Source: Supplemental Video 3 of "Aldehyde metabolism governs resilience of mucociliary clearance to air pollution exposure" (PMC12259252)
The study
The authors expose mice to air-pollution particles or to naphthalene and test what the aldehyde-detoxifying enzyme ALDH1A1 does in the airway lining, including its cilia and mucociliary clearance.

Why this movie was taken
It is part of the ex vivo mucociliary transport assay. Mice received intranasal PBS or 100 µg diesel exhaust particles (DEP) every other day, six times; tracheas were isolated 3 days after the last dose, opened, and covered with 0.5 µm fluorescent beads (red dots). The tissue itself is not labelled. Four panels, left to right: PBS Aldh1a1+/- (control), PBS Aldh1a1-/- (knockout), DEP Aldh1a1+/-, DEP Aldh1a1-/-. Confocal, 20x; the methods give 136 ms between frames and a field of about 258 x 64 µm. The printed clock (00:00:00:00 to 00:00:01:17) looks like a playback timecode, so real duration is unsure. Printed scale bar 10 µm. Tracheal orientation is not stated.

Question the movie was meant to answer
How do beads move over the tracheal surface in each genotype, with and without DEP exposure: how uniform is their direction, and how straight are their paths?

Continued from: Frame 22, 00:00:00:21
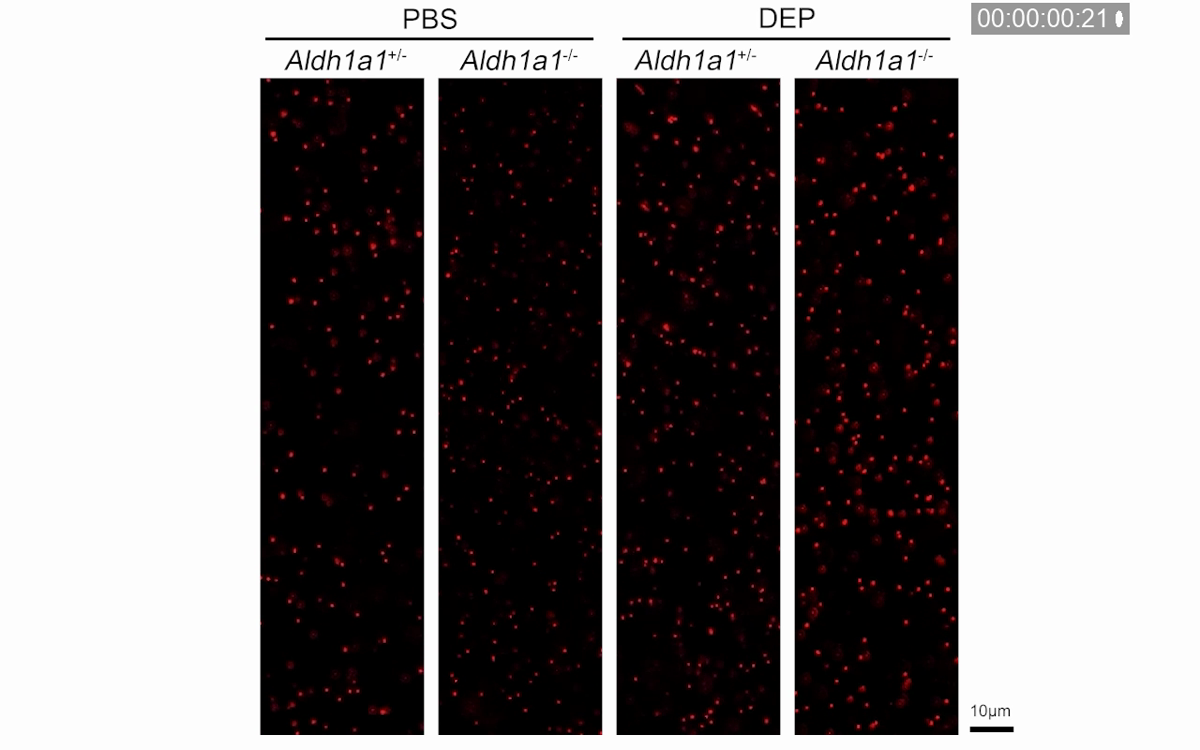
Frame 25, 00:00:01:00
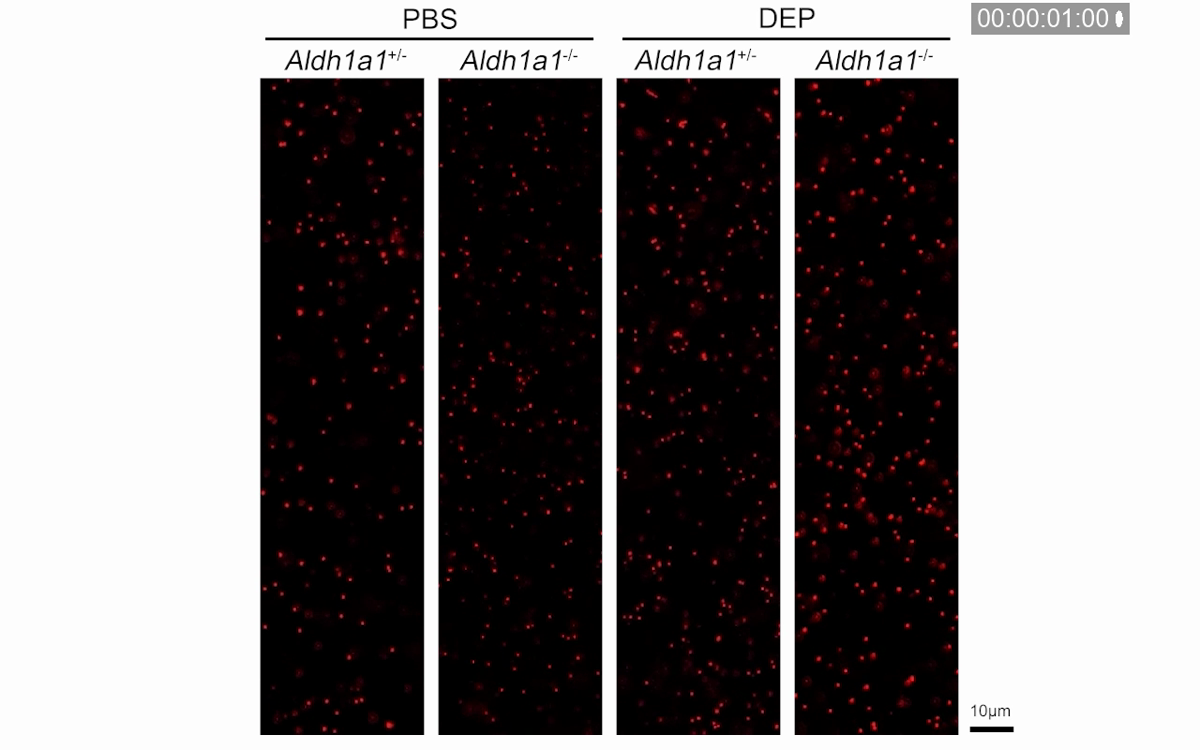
The control cilia keep driving directed flow: separate bead groups advance about 3 µm by the printed bar on the familiar slant. Their heading still has not reversed, which fits straight paths and aligned strokes. The PBS knockout transports equally well, about 3 µm at the median, nearly crosswise with the same heading as before; its beads still move farther toward one end.

The DEP heterozygote lining moves beads obliquely by about 2.4 µm, a little less than control here. Much of the travel again comes late in all tracheas, consistent with uneven playback.

In the DEP knockout, beads move about 0.9 µm, and the dense mid-field row loses some of its regular spacing. Beneath this mixing the population keeps drifting along the strip, about 0.7 µm on average, with almost nine in ten beads going that way. The random scatter around the local flow is the same here as in the other three tracheas, so diffusion alone explains the loosening row. Free jitter of that size argues against a stiff or thick mucus gel holding the beads and leaves weak propulsion as the better explanation.

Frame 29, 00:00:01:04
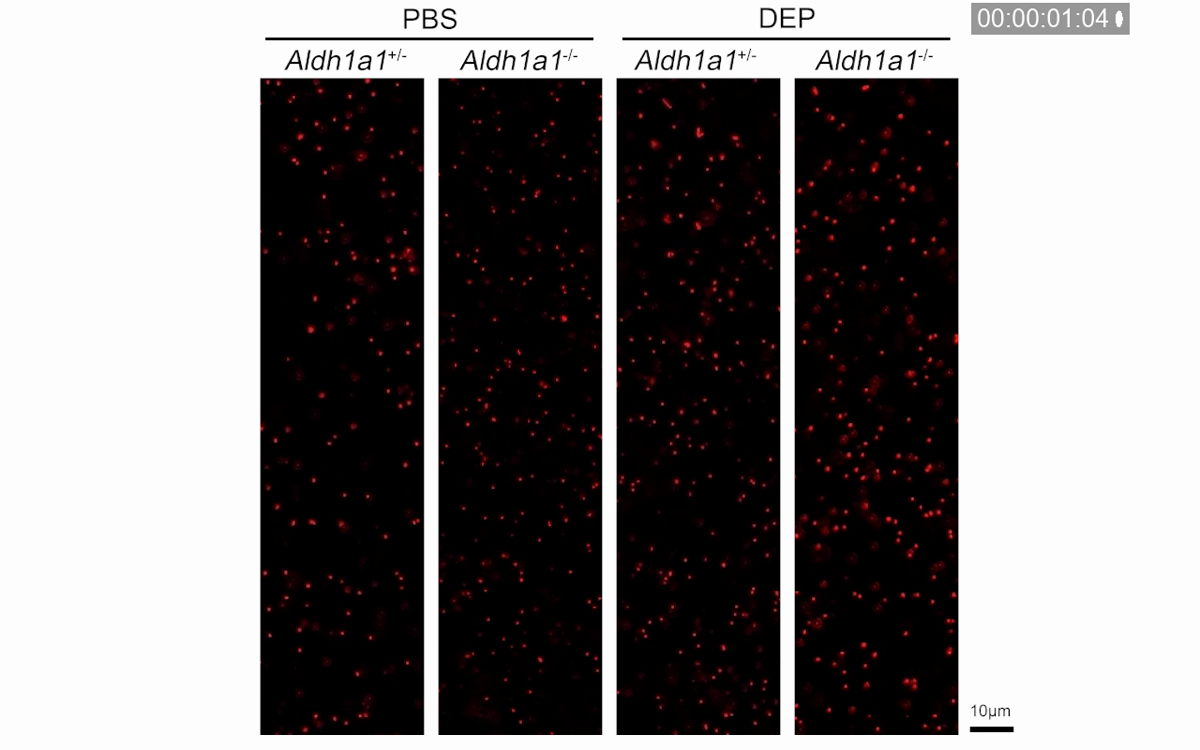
The cilia keep pumping fluid in both PBS tracheas and in the DEP heterozygote, and this longer interval carries beads farther. Control beads advance about 4.4 µm by the printed bar on the unchanged slant, again fitting straight paths and well-aligned strokes. The PBS knockout matches this at about 4.3 µm nearly crosswise, from 3 µm toward its slow end to 6 µm toward its fast end. In the DEP heterozygote, a rod-like bead aggregate and nearby single beads share an oblique course, and beads travel about 3.5 µm. Cilia there can therefore still transport a clump, despite repeated DEP.

The DEP knockout departs from this pattern: beads shift only about 1.1 µm. Directed travel accumulates faster than diffusive wandering, and here too a direction emerges: four in five beads go the same way along the strip, with a mean drift of about 0.7 µm, less than a fifth of control. Cilia are therefore probably still pushing, but feebly. Slow, sparse or misaligned cilia could explain it; a more viscous layer is less likely, because these beads jitter as much as those in the other tracheas.

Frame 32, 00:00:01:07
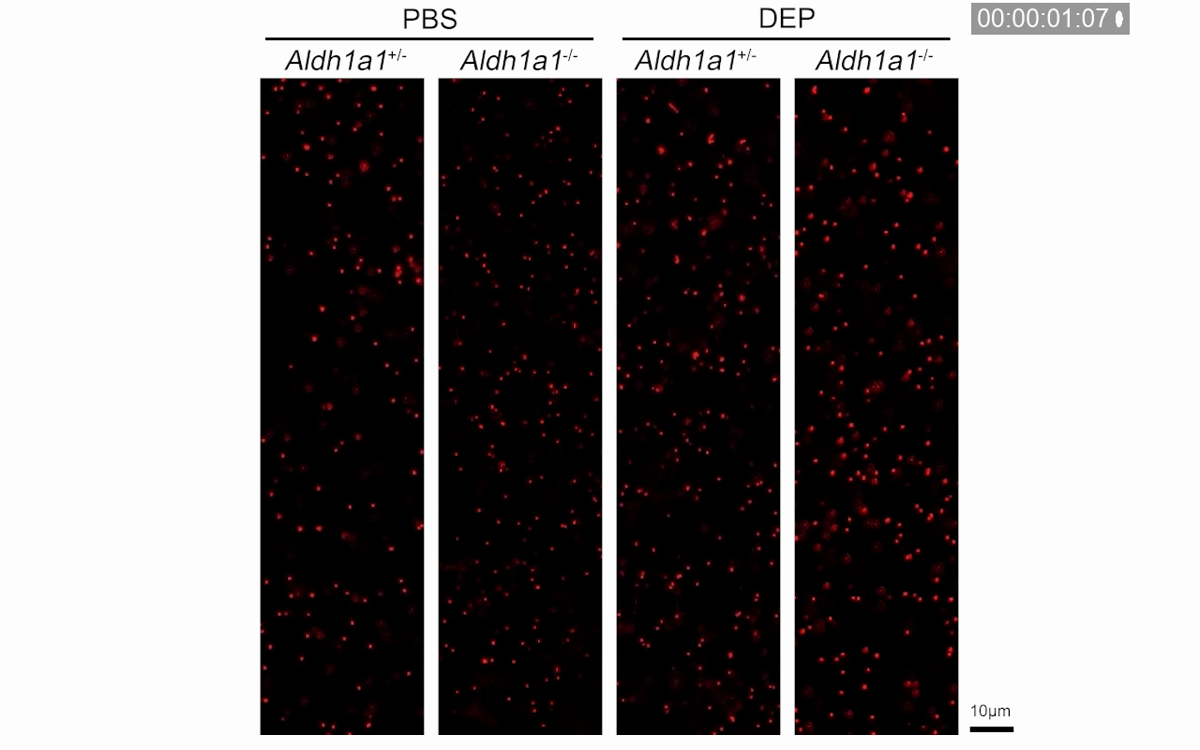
The cilia in both PBS tracheas and the DEP heterozygote keep pumping. Control beads advance about 2.4 µm by the printed bar on their unchanged slant, as expected of aligned strokes. PBS knockout beads also share one nearly crosswise heading and cover about 1.6 to 3.7 µm depending on their place along the strip, so speed varies more than direction. Movement is small at the start of the interval and then resumes in all four tracheas at once, which points to uneven playback and not to pauses in beating.

In the DEP heterozygote, beads move about 2 µm. The rod-like clump advances about 2 µm while a bright neighbouring aggregate moves about 3 µm on a similar course. Different heights above the cilia, or locally unequal drive, could explain this.

The DEP knockout still transports least, with a median shift of about 0.8 µm, but more than four in five beads slip the same way along the strip, by about 0.5 µm on average. This continues the slow shared drift of the earlier intervals. A rigid shift of the sample is not excluded by these beads alone, but weak ciliary drive explains it more simply.

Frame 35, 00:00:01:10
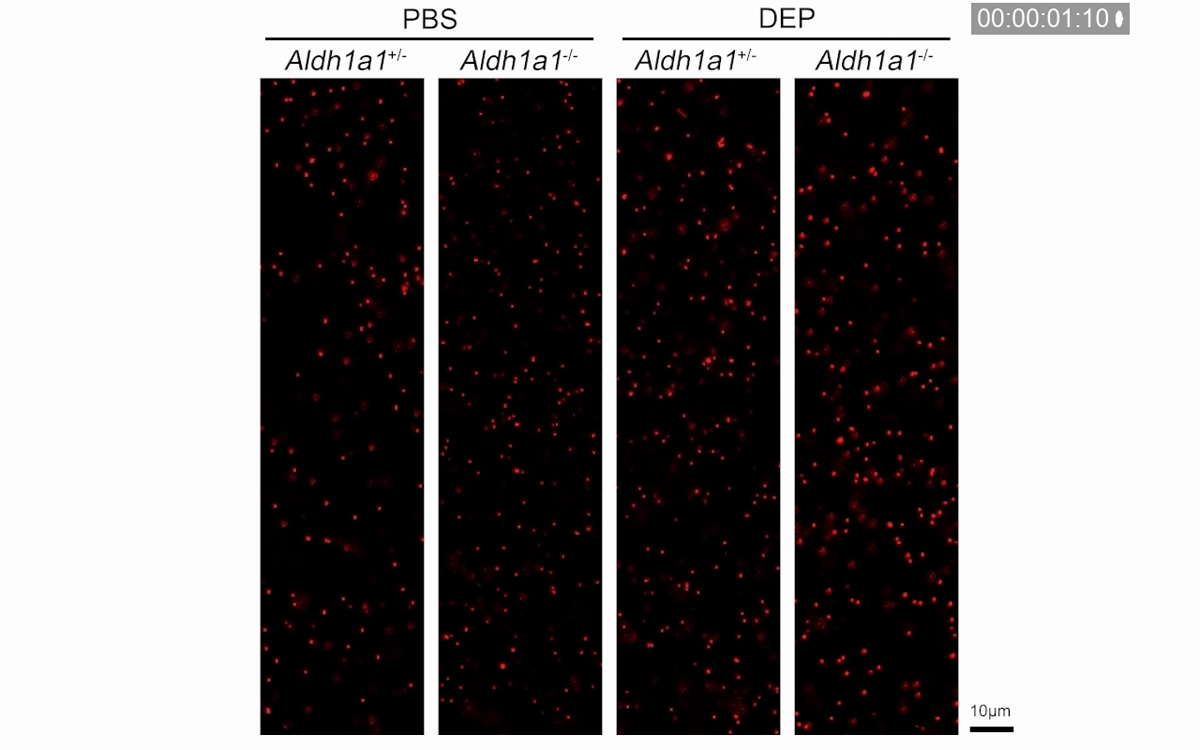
The cilia in both PBS tracheas and the DEP heterozygote keep up directed transport; more of the travel comes early in the interval in each, as uneven playback would give. Control beads in widely separated places advance about 3 µm by the printed bar on the unchanged slant, as expected of well-aligned strokes. The PBS knockout lining moves beads about 2.8 µm nearly crosswise, reaching almost 4 µm toward its fast end. Its average drive therefore matches control, as it has throughout.

In the DEP heterozygote, the rod-like clump and its bright neighbour now travel together at about 2.5 µm, so their speed difference in the last interval was probably transient.

The DEP knockout again shows little net transport, about 0.6 µm of mean drift along the strip. One bead in the lower row shifts against some of its neighbours, and about one in six does so across the field. Free diffusion on top of this slow drift predicts such reversals over so short an interval, so they do not contradict the shared slip. They do show that the fluid is loose enough for beads to move independently.

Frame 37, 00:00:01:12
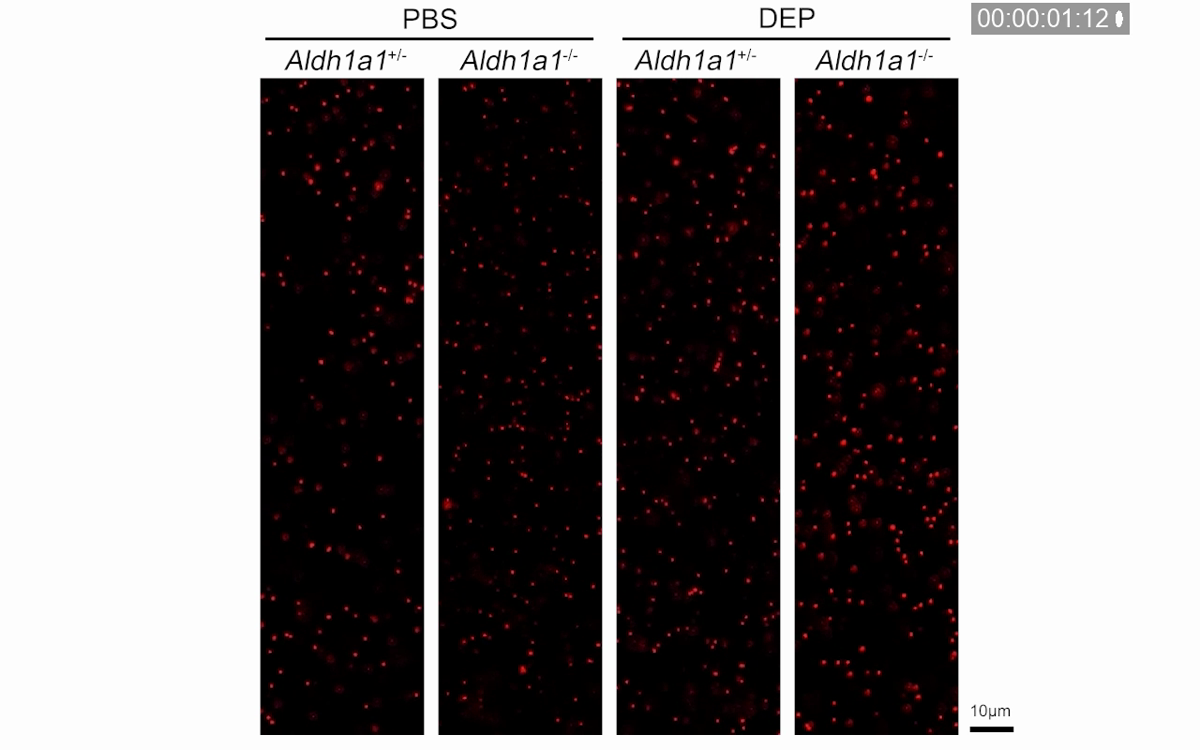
The cilia in both PBS tracheas and the DEP heterozygote keep pumping. Control beads advance about 2.4 µm by the printed bar on the same slant, consistent with aligned strokes. The PBS knockout's drive remains graded: one large bright bead or clump in the fast region near one end travels about 4.7 µm almost straight across, while mid-strip beads move about 2.5 µm and those at the slow end less. The bright bead also outruns its neighbours, which move about 3.2 µm, so it may ride higher in the flow.

In the DEP heterozygote, the rod-like clump and its bright neighbour advance about 2.5 to 3 µm on a shared oblique course. A mid-strip clump moves about 2 µm and appears to lengthen, because single beads beside it line up with its compact core. This is probably independent wandering of loosely grouped beads, and need not mean that one rigid aggregate tumbled.

The DEP knockout still shows the least transport, with beads shifting about 0.8 µm. Nearly nine in ten drift the same way along the strip, so weak directed flow continues beneath the diffusion.

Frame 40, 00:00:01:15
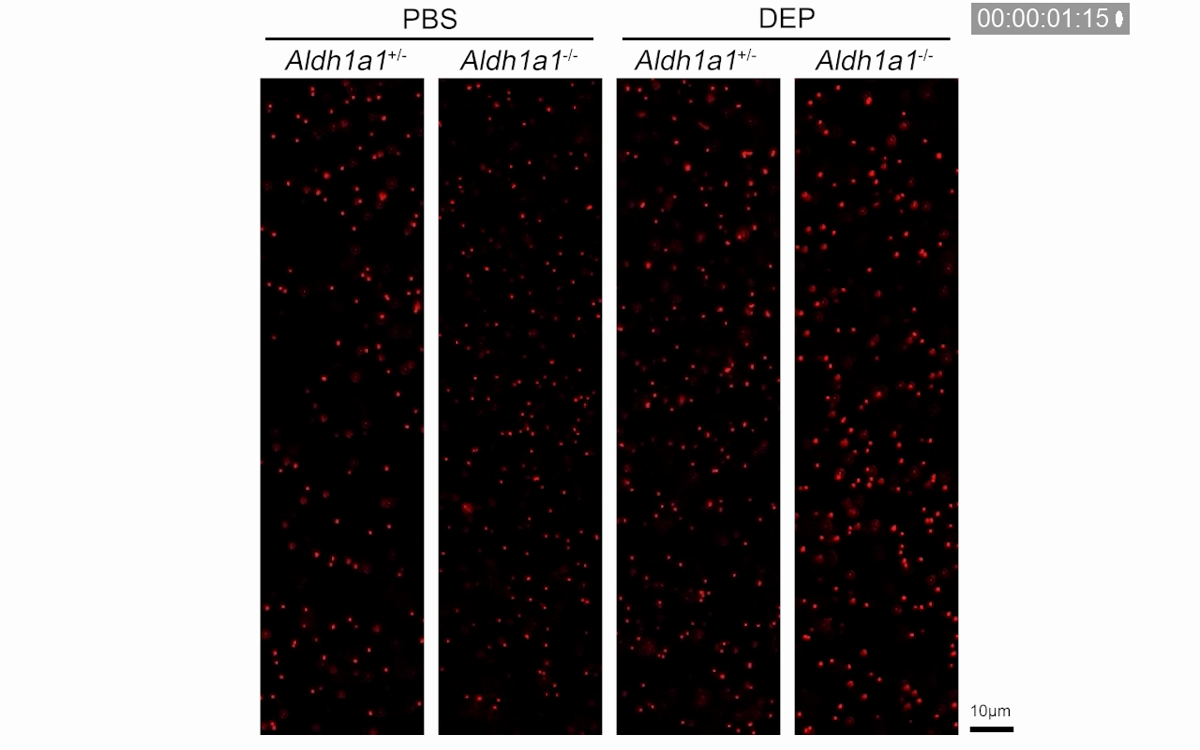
The cilia in the control still push fluid along the same slant, with beads across the strip advancing about 2.5 µm by the printed bar. The PBS knockout pumps as far at the median, but unevenly: a large blurred clump travels about 4.7 µm crosswise while mid-strip beads move about 2.4 µm. Single beads level with the clump move about 3 µm, so part of its lead belongs to that faster stretch of the strip and the rest is probably greater height in the flow. Their shared heading again points to aligned strokes.

In the DEP heterozygote, the rod-like clump and its bright neighbour each advance about 3 µm obliquely. The mid-strip clump that had looked elongated is more compact again, and the beads beside it keep changing position relative to its core, which favours separate beads over one tumbling body.

The DEP knockout still transports least. Most beads stay within about 1 µm, yet more than four in five have again shifted the same way along the strip, by about 0.5 µm on average. Net propulsion is persistently weak but not absent. Whether cilia are sparse, slow or misaligned stays unresolved.

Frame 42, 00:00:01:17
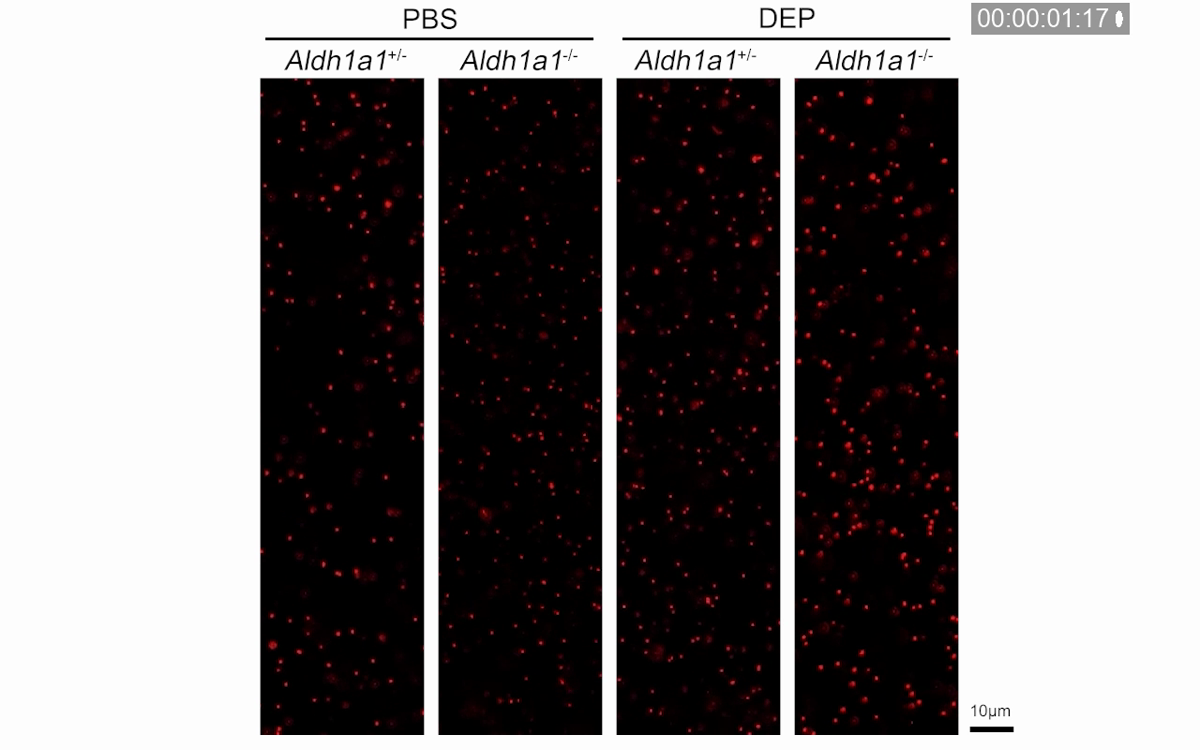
The cilia in both PBS tracheas and the DEP heterozygote keep pumping to the end. Control beads advance about 2.5 µm by the printed bar on their unchanged slant, so aligned strokes still give straight paths. In the PBS knockout the large blurred clump again travels about 4.3 µm, mostly crosswise, while mid-strip beads move about 2.6 µm. The DEP heterozygote carries aggregates and single beads about 2.6 µm together, its heading now back to mostly crosswise. All three move mostly early in the interval, again pointing to uneven playback.

The DEP knockout moves least to the end, most beads shifting 1 µm or less, with three in four still going the same way. Over the whole recording its slow drift never changed direction: the few beads followed throughout gained about 8 µm, against about 38 µm for one in control. Flow therefore weakened strongly only where ALDH1A1 loss and DEP coincided. Aldehyde injury to ciliated cells could explain this, but one field per condition cannot establish it or distinguish lost, misaligned or slow cilia. Mucus drag looks less likely, because beads jitter equally in all four tracheas.

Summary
Mouse tracheal multiciliated cells turn ATP into fluid flow: dynein-driven cilia with aligned power strokes push the surface layer, which carries the beads. From 00:00:00:00 to 00:00:01:17 the control lining kept one slanted heading and even speed. The PBS knockout pumped as fast on average, nearly crosswise, with speed rising about twofold from one end of the strip to the other. The DEP heterozygote pumped evenly and obliquely, about 15% slower than control, with a passing turn of its heading (00:00:00:19 to 00:00:01:07). The DEP knockout flowed at about a fifth of control speed, along the strip, and the same drift recurred in every interval. Random jitter was equal in all four, so its fluid is probably not thicker and its beads are not held; weak ciliary drive is the likelier cause. ALDH1A1 may protect ciliated cells from DEP-related aldehydes, but the beads report neither aldehydes nor cilia. Playback is uneven and the bar disagrees with the stated field, so comparisons between panels are the most secure.

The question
Largely answered for these four fields. Direction is almost uniform in control, PBS knockout and DEP heterozygote: over longer tracks no bead reverses, and net travel is about 92 to 94% of path length. Fast, straight, well-coordinated bead paths are also reported for other wild-type mouse tracheas (PMC8008965). In the DEP knockout, headings scatter widely and net travel is only about half of path length. Adding the same jitter to its slow drift predicts almost exactly this loss of straightness and most of the scatter. Wandering paths here therefore mainly show weak flow, and do not by themselves show disordered cilia. Bead tracks cannot separate few, slow or misaligned cilia, and several animals are needed.

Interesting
1. The DEP knockout still drifts one way, in all parts of the strip, somewhat faster toward one end (00:00:00:08, 00:00:00:19, 00:00:00:21). Some cilia probably still beat with a common orientation. Confidence is high for the drift and moderate for its ciliary source, since sample drift could add to it. In the paper's naphthalene movie the exposed knockout also drifts slowly, at about a fifth of its untreated control. Blocking beating while tracking beads would test this.

2. In the PBS knockout, beads at one end consistently travel about twice as far as at the other, whatever their blur (00:00:00:03, 00:00:01:04, 00:00:01:15). Ciliated-cell density or beating may vary along the tissue, or the imaged plane may tilt. A clump outruns even its neighbours, perhaps by riding higher. Confidence is high for the gradient, low for its cause. Depth-resolved tracking with labelled cilia would separate these.

3. Jitter is the same in all four tracheas, and beads in the DEP knockout mix freely (00:00:01:00, 00:00:01:10). This argues against a mucus gel holding them; submerged mouse tracheas elsewhere also lacked a continuous mucus layer (PMC2654158). Confidence is moderate, because mucus beneath the imaged plane could still load the cilia. Mucin staining and high-speed cilia imaging would test this.

